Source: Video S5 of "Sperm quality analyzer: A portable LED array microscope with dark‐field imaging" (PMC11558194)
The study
The authors build a compact microscope lit by a programmable LED array, write tracking software for it (LabCASA, in LabVIEW), and test both for measuring the motility of human sperm from clinic patients.

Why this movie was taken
It shows the software analysing one recording. Sperm were purified by swim-up, diluted in fertilization medium and placed in a 10 µm deep counting chamber. Imaging is label-free dark field: sperm are bright on a dark background. The movie is a capture of the software's Motility tab: image on the left, readouts on the right (sperm count, frame settings, and VCL, VAP, VSL, STR, LIN and WOB, which describe speed and path shape). The software segments the heads by threshold and size and draws each tracked path as a line; colours only distinguish individual sperm. The panel gives a 10X objective, 33.3 ms between frames and 48 frames, about 1.6 s. No scale bar; temperature and patient are not stated for this clip.

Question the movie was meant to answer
How do individual sperm in the field move, and can their heads be followed from frame to frame?

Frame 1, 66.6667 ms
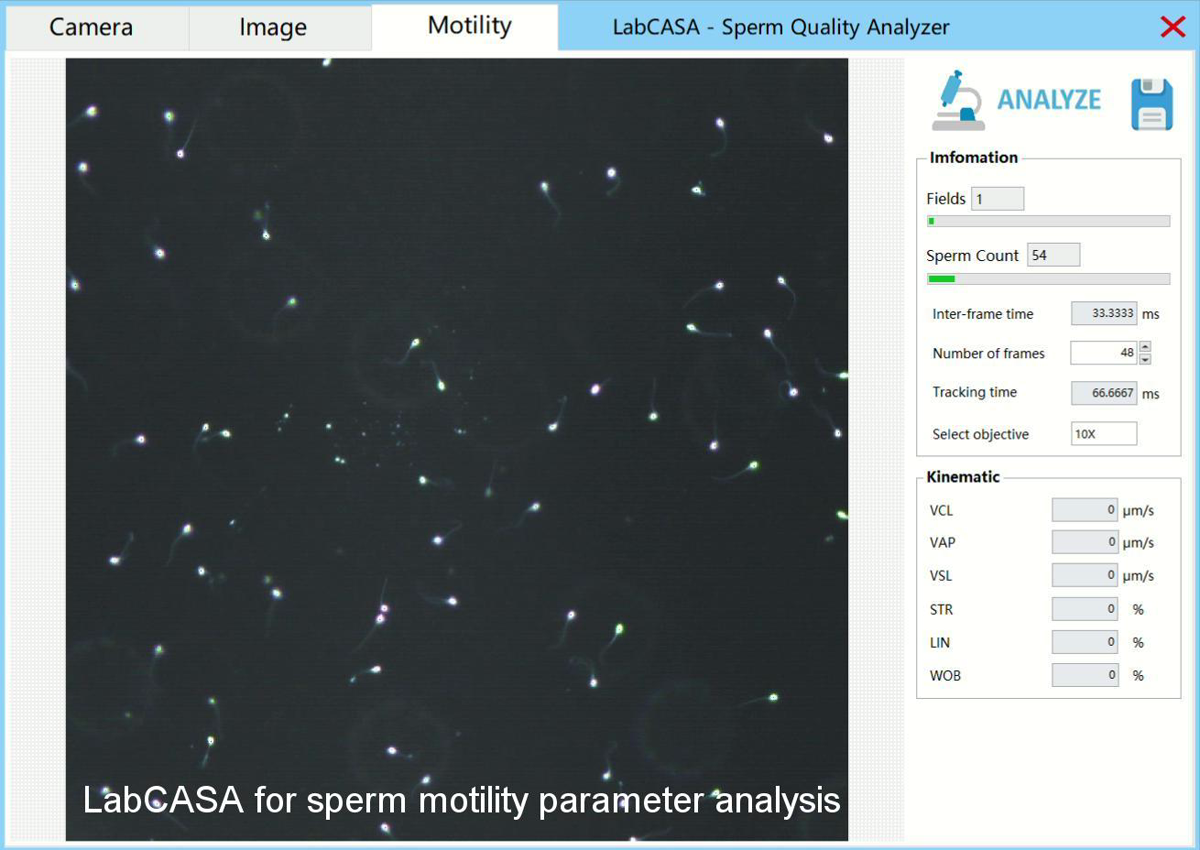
These are human sperm, each a compact head of condensed paternal DNA driven by a long flagellum. From other work, dynein motors slide the microtubule doublets of the axoneme past one another, using ATP from glycolysis and midpiece mitochondria. Because that sliding is constrained and switched from side to side, it becomes a bending wave that travels toward the tail tip and pushes the cell head-first, while the head swings about its mean course. Swim-up has enriched for cells that can do this. The shallow chamber confines their paths nearly to one plane, although human sperm swimming near a surface usually also roll about their long axis (PMC5680276). The recording asks how each head moves: VCL follows its full path, VSL its net progress, and VAP the smoothed course between them.

At 66.7 ms, the sperm are dispersed and point in many directions, with no common heading. Their dense heads scatter strongly; the thin flagella are faint, several of them curved as expected of a beating tail, though one frame cannot separate a live bend from a fixed one. Two heads nearly touch, perhaps just crossing paths, and a patch of small tailless particles is probably debris. The software counts 54 sperm, but no tracks are drawn and all kinematics read zero, so which cells are swimming remains unknown.

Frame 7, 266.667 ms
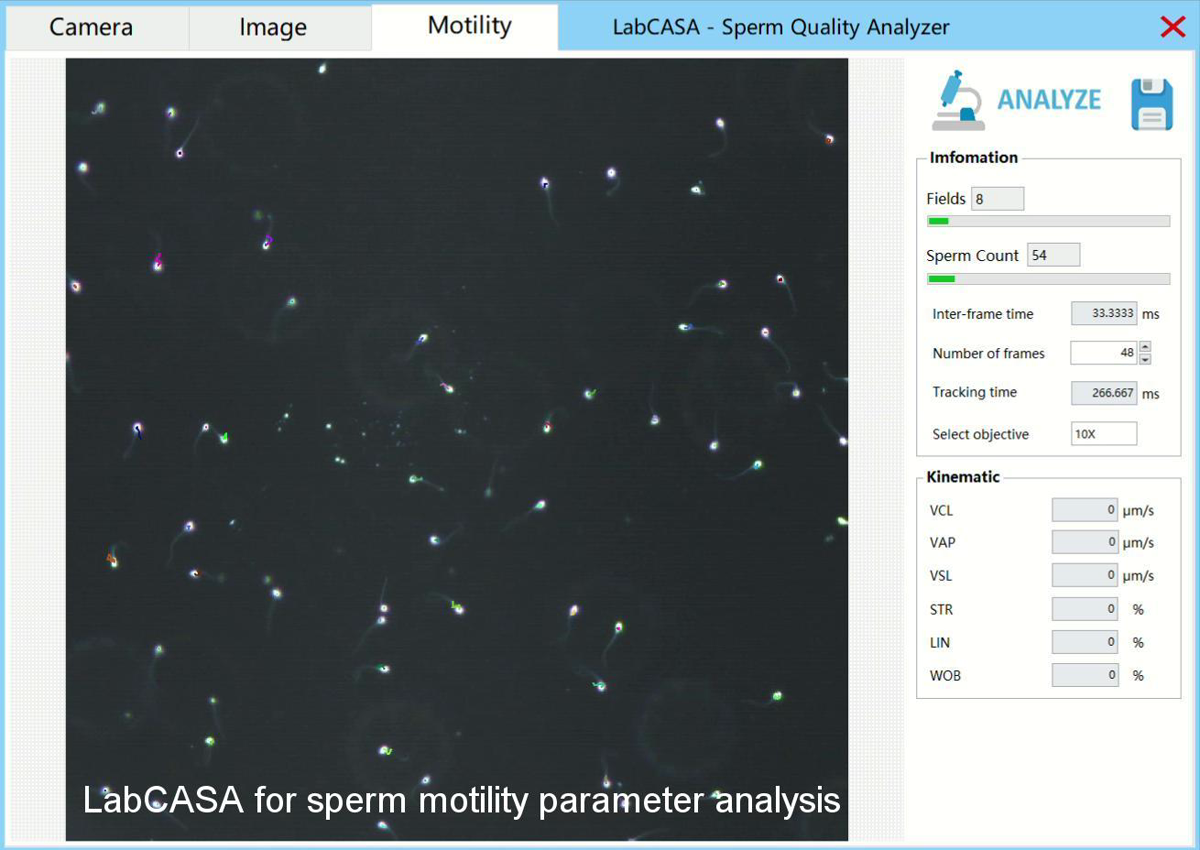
Many of the sperm are swimming. Over these 200 ms a subset of heads advances by roughly one head length, and where the flagellum is visible the head usually leads and the tail trails, as expected if bending waves run toward the tail tip. The tails of several of these cells change curvature, so their bends are live. The first short tracks are jagged, probably because each beat swings the head sideways; human sperm typically beat about 10 to 20 times a second, so this interval holds only a few beats, coarsely sampled.

Other heads barely move, and the debris patch keeps its arrangement, so the displacement is self-propulsion and not bulk flow. The cells that stay in place are not all alike. Left of the debris, one head rocks while its tail whips, and the lower cell of the nearly touching pair changes its tail bend while its partner's tail keeps one shape. These are probably live sperm that are held in place; cells with unchanging tails are probably immotile. The two touching heads stay together, which weakens my crossing-paths suggestion. Count holds at 54 to 55, and kinematics still read zero, so speeds remain unmeasured.

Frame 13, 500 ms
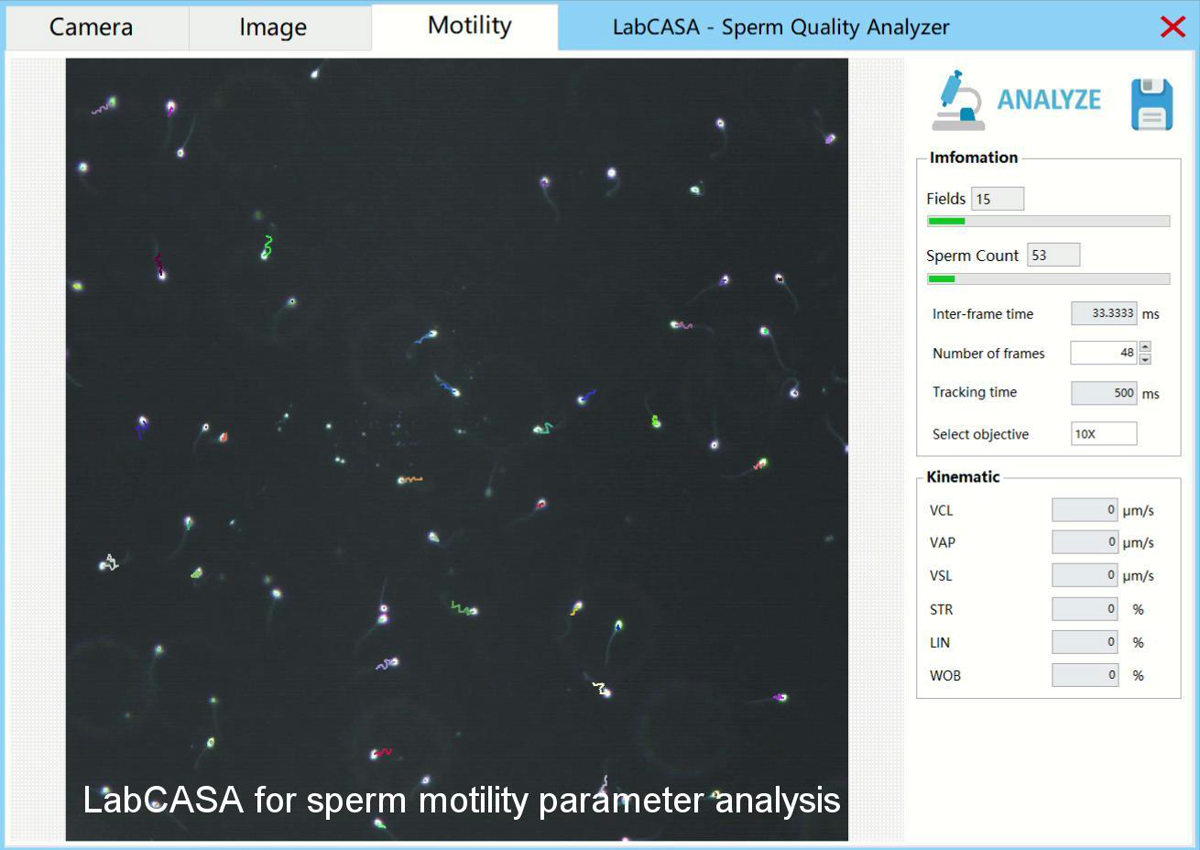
The swimming sperm are now separating by how well flagellar beating is converted into progress. Several heads have kept their course and moved another one to two head lengths, leaving tracks that zigzag regularly about a fairly straight axis. This supports the earlier idea that the beat swings the head from side to side: bending waves drive the cell forward while their alternating sideways forces rock it. At 33.3 ms per image, fast beats may be undersampled, so the teeth cannot be counted as beat frequency.

Other live cells gain little. Near the left edge, one head traces an irregular loop and a neighbour folds its path into a compact knot, giving a long path for little net travel. They may have an asymmetric beat, or be partly tethered to the glass; I can't tell which.

Many heads remain essentially in place, some with motionless tails and a few with tails that still beat. In the touching pair the lower cell keeps bending its tail while the upper one's stays fixed, so a live sperm held against an immotile one now fits better than two crossing paths. Kinematics still read zero, and the count of 53 is close to earlier values.

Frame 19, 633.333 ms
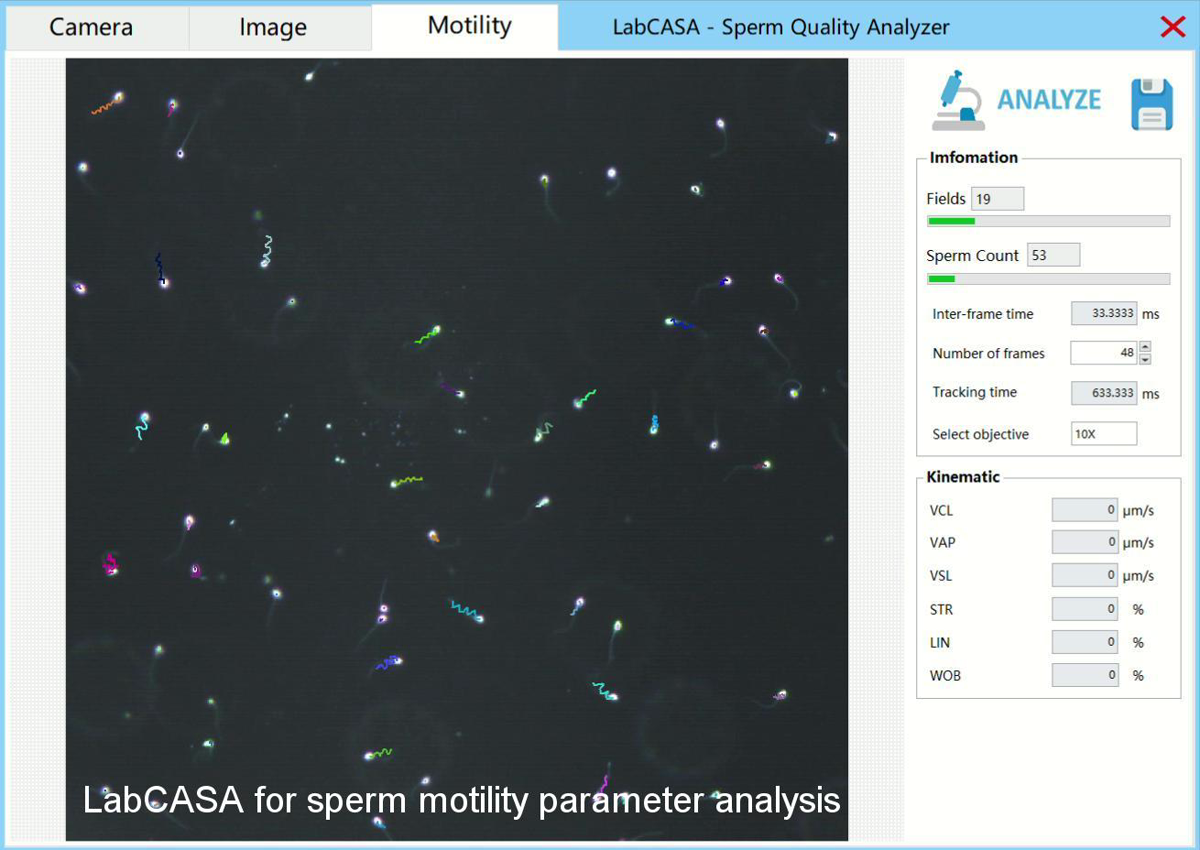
The progressive sperm keep swimming on nearly the same headings and add roughly another half to one head length in 133 ms, at a similar pace to before. Taking a head as 4 to 5 µm long, that is very roughly 20 to 40 µm/s, in the range of ordinary progressive human sperm. Their new path continues the same zigzag in many directions, so each flagellum is probably still beating nearly symmetrically: sideways forces largely cancel over each cycle while the forward push adds up.

The looping cell near the left edge swings its head back and forth over its own track, but the centre of that swing has crept about one head length since the start. A loosely tethered sperm, as described in mouse, pivots about a point at the base of its head (PMC4354980); this head is not pivoting on a fixed point. Slow swimming with a very wide or asymmetric beat is therefore at least as likely as a tether, which would have to be at the tail and slack. Its neighbour stays knotted. Both give high VCL but low VSL.

The lower cell of the touching pair still flexes its tail without leaving its partner, while other still cells show no movement of head or tail. Kinematics remain zero.

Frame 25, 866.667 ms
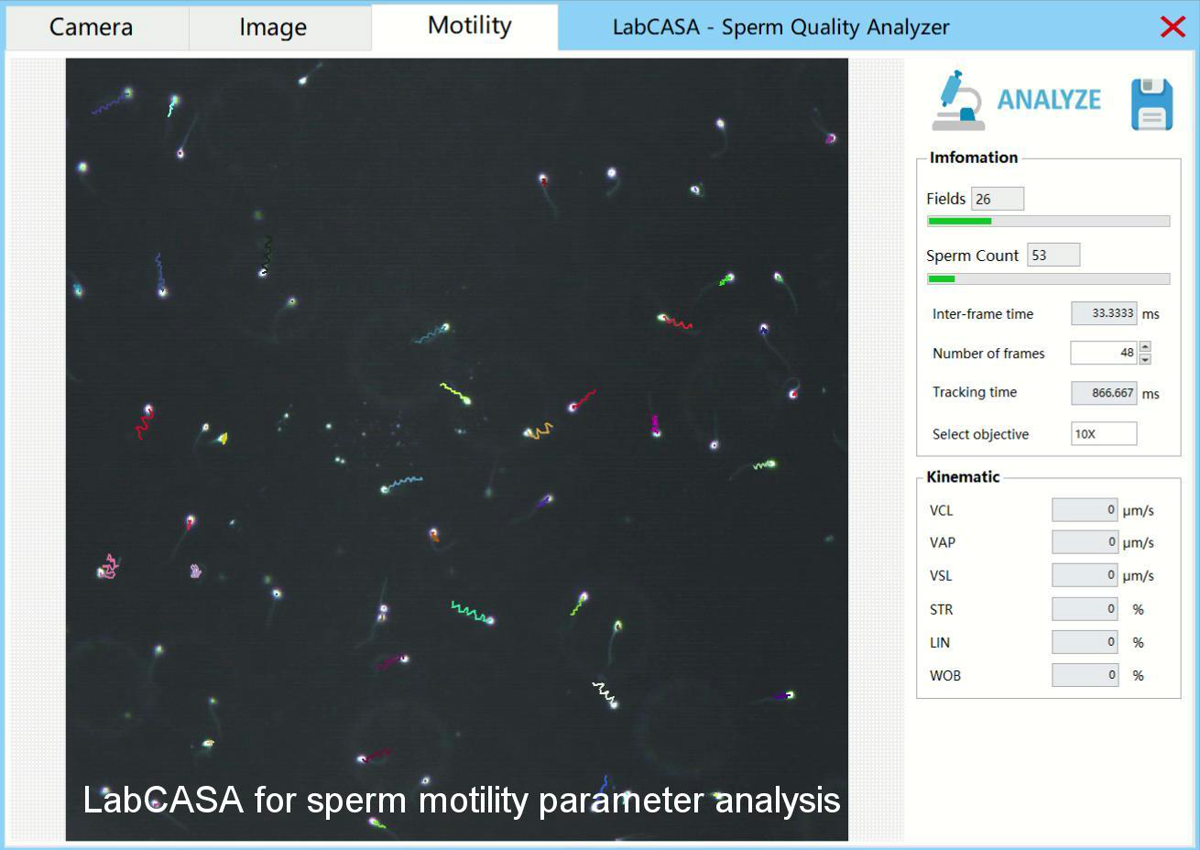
Most progressive sperm hold their headings and add about one head length in 233 ms, so their flagella are still converting beats into forward motion. That is net progress of roughly 20 to 30 µm/s by the head-length ruler, within my earlier range. One exception to the straight courses is the cell just below the debris, whose path has begun to bow to its left.

The longer tracks now show that these cells differ in style. Some heads leave a narrow ripple, while one beside the debris patch swings about a head length from side to side as it advances; another packs tight teeth into a short path. Probably their flagella differ in bend amplitude, frequency or symmetry, though sparse sampling can distort the apparent swing.

The looping cell near the left edge crosses to the other side of its tangle, still within about two head lengths of where it began. Its head is plainly free to move and its mean position keeps creeping the same way, so any tether is loose or at the tail. Its neighbour stays knotted. In the touching pair, the lower cell's tail makes a larger swing and its head edges toward its immotile partner, as if its beat were pushing it there.

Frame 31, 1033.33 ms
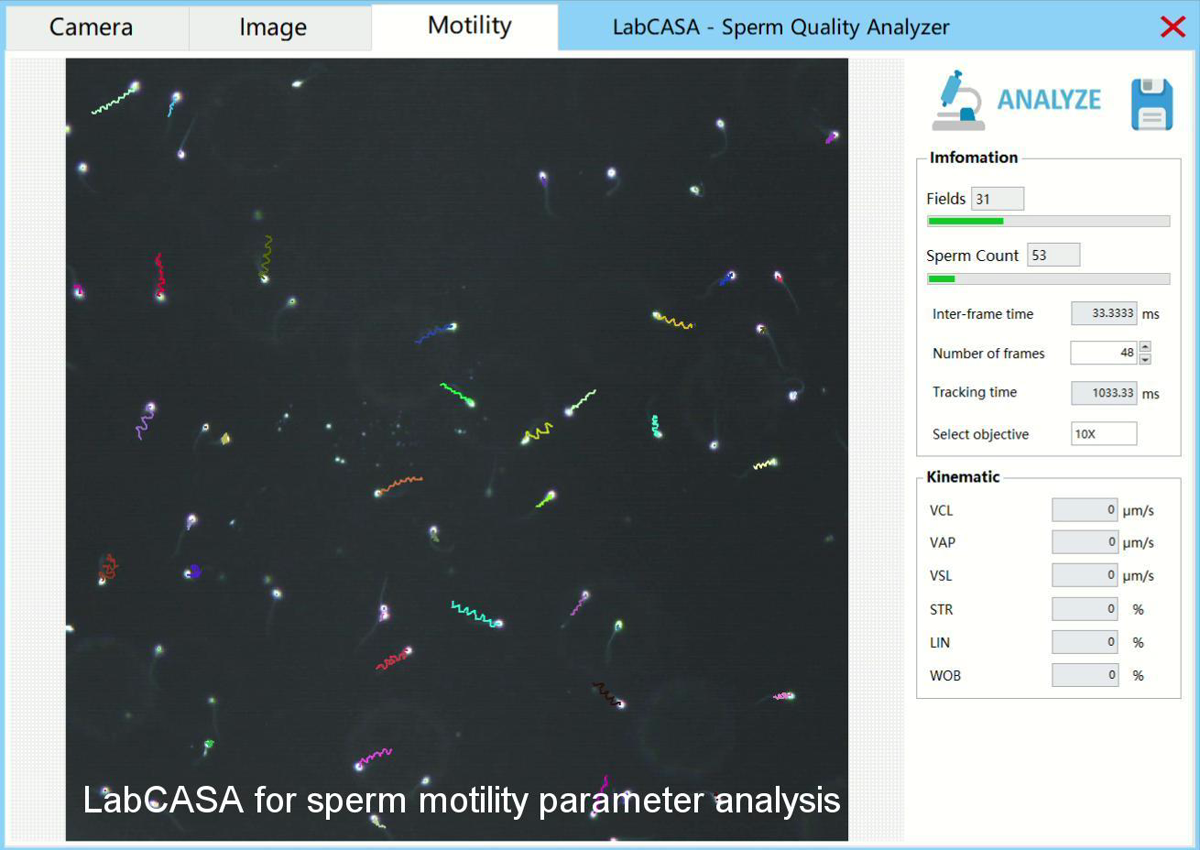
The progressive sperm keep swimming, adding from about a third to more than one apparent head length in 167 ms, so propulsion is uneven between them. Most hold their course, while the cell just below the debris goes on bending to its left. The cell farthest toward the upper left corner has covered about seven head lengths in about a second. With a head near 5 µm, its net speed is roughly 30 to 35 µm/s, at the fast end of this field. Its visible length is a poor ruler: human sperm are roughly 55 µm long, but here only about the nearer half of the flagellum scatters enough light to be seen.

The wide-swinging cell beside the debris patch moves mostly across its axis this time, so much of its head motion adds to VCL rather than VSL. The looping cell creeps on along the edge of its tangle, and its neighbour's head now pokes out of its knot by most of a head length, so both are live and only loosely confined, if at all. New heads appear at the left border, probably sperm swimming in. The lower cell of the touching pair keeps beating, with its head now pressed close to its partner.

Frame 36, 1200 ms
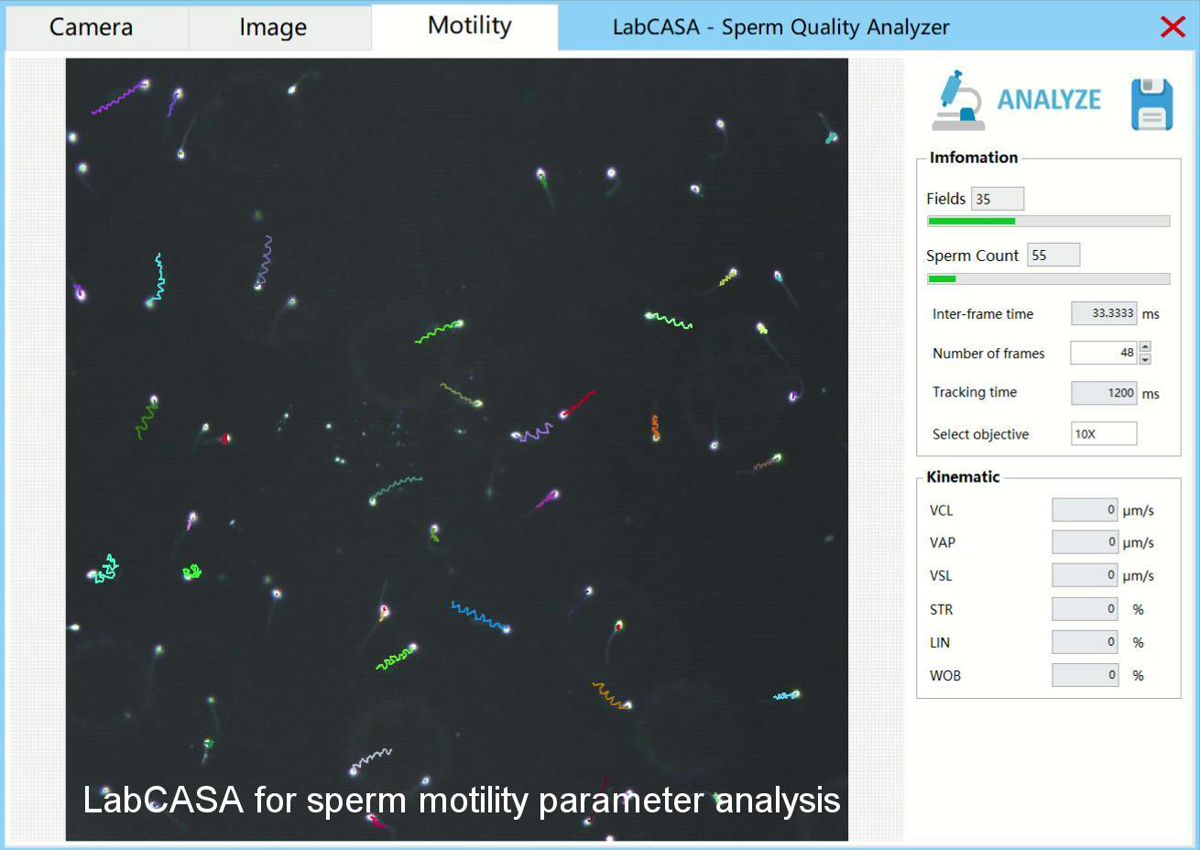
Curving is now clear in several progressive sperm. The cell just below the debris has turned about 40 degrees to its left since the start, and one lower in the field also arcs to its left. Of two sperm swimming side by side well to the left of the debris, one bears away to its own right and its neighbour bends slightly the same way. From other work, a symmetric beat gives a straight path and an asymmetric one a curved path (PMC5680276), and rolling can cancel such a bias (PMC8387022). So these cells probably have a small beat asymmetry that is not averaged out; hydrodynamic pull from the glass could also contribute. Others, including the upper-left cell, stay nearly straight.

The wide-swinging cell again advances along its axis, so its earlier crosswise motion was probably part of its head swing, not a stall. The looping cell's head pokes outside its tangle, which further weakens tethering, while its neighbour makes no net gain. The lower head of the touching pair now lies against its partner and the two are hard to separate, so the path drawn there is unreliable. Sperm at the left border have moved farther inside, supporting entry and helping explain the count of 55. Other cells stay still, and kinematics remain zero.

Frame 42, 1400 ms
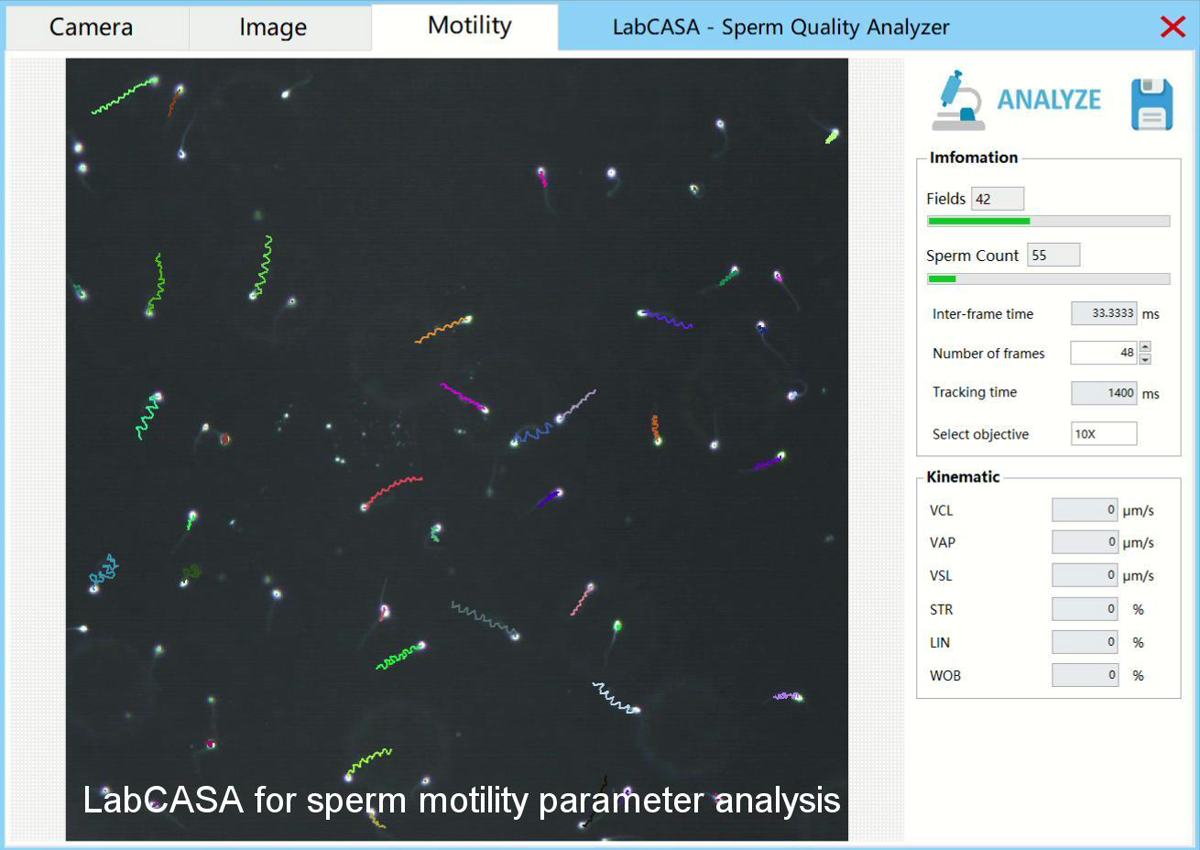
The two looping sperm near the left edge are making headway. The looping cell moves farther beyond its tangle, continuing a slow drift of its mean position, and its neighbour shifts out of its knot by about a head length. A short, fixed tether therefore looks less likely for both. Free swimming with a wide, strongly asymmetric or irregular beat now fits better, although a loose or intermittent attachment could also give way like this; mouse sperm have been seen to detach and swim off (PMC4354980).

The cell just below the debris keeps curving to its left, which supports a persistent beat bias. Of the two sperm swimming side by side, one runs nearly straight this time while the other drifts to its own right; such short sidesteps are no larger than their head swing, so they do not show that the turning itself changed. The wide-swinging cell shifts mostly crosswise again, consistent with its head swing, while the upper-left cell swims on straight at roughly 30 µm/s.

Two sperm at the left border move farther in, one of them toward a motionless sperm. Neither is given a drawn path, so the software probably draws only heads present at the start. Kinematics remain zero.

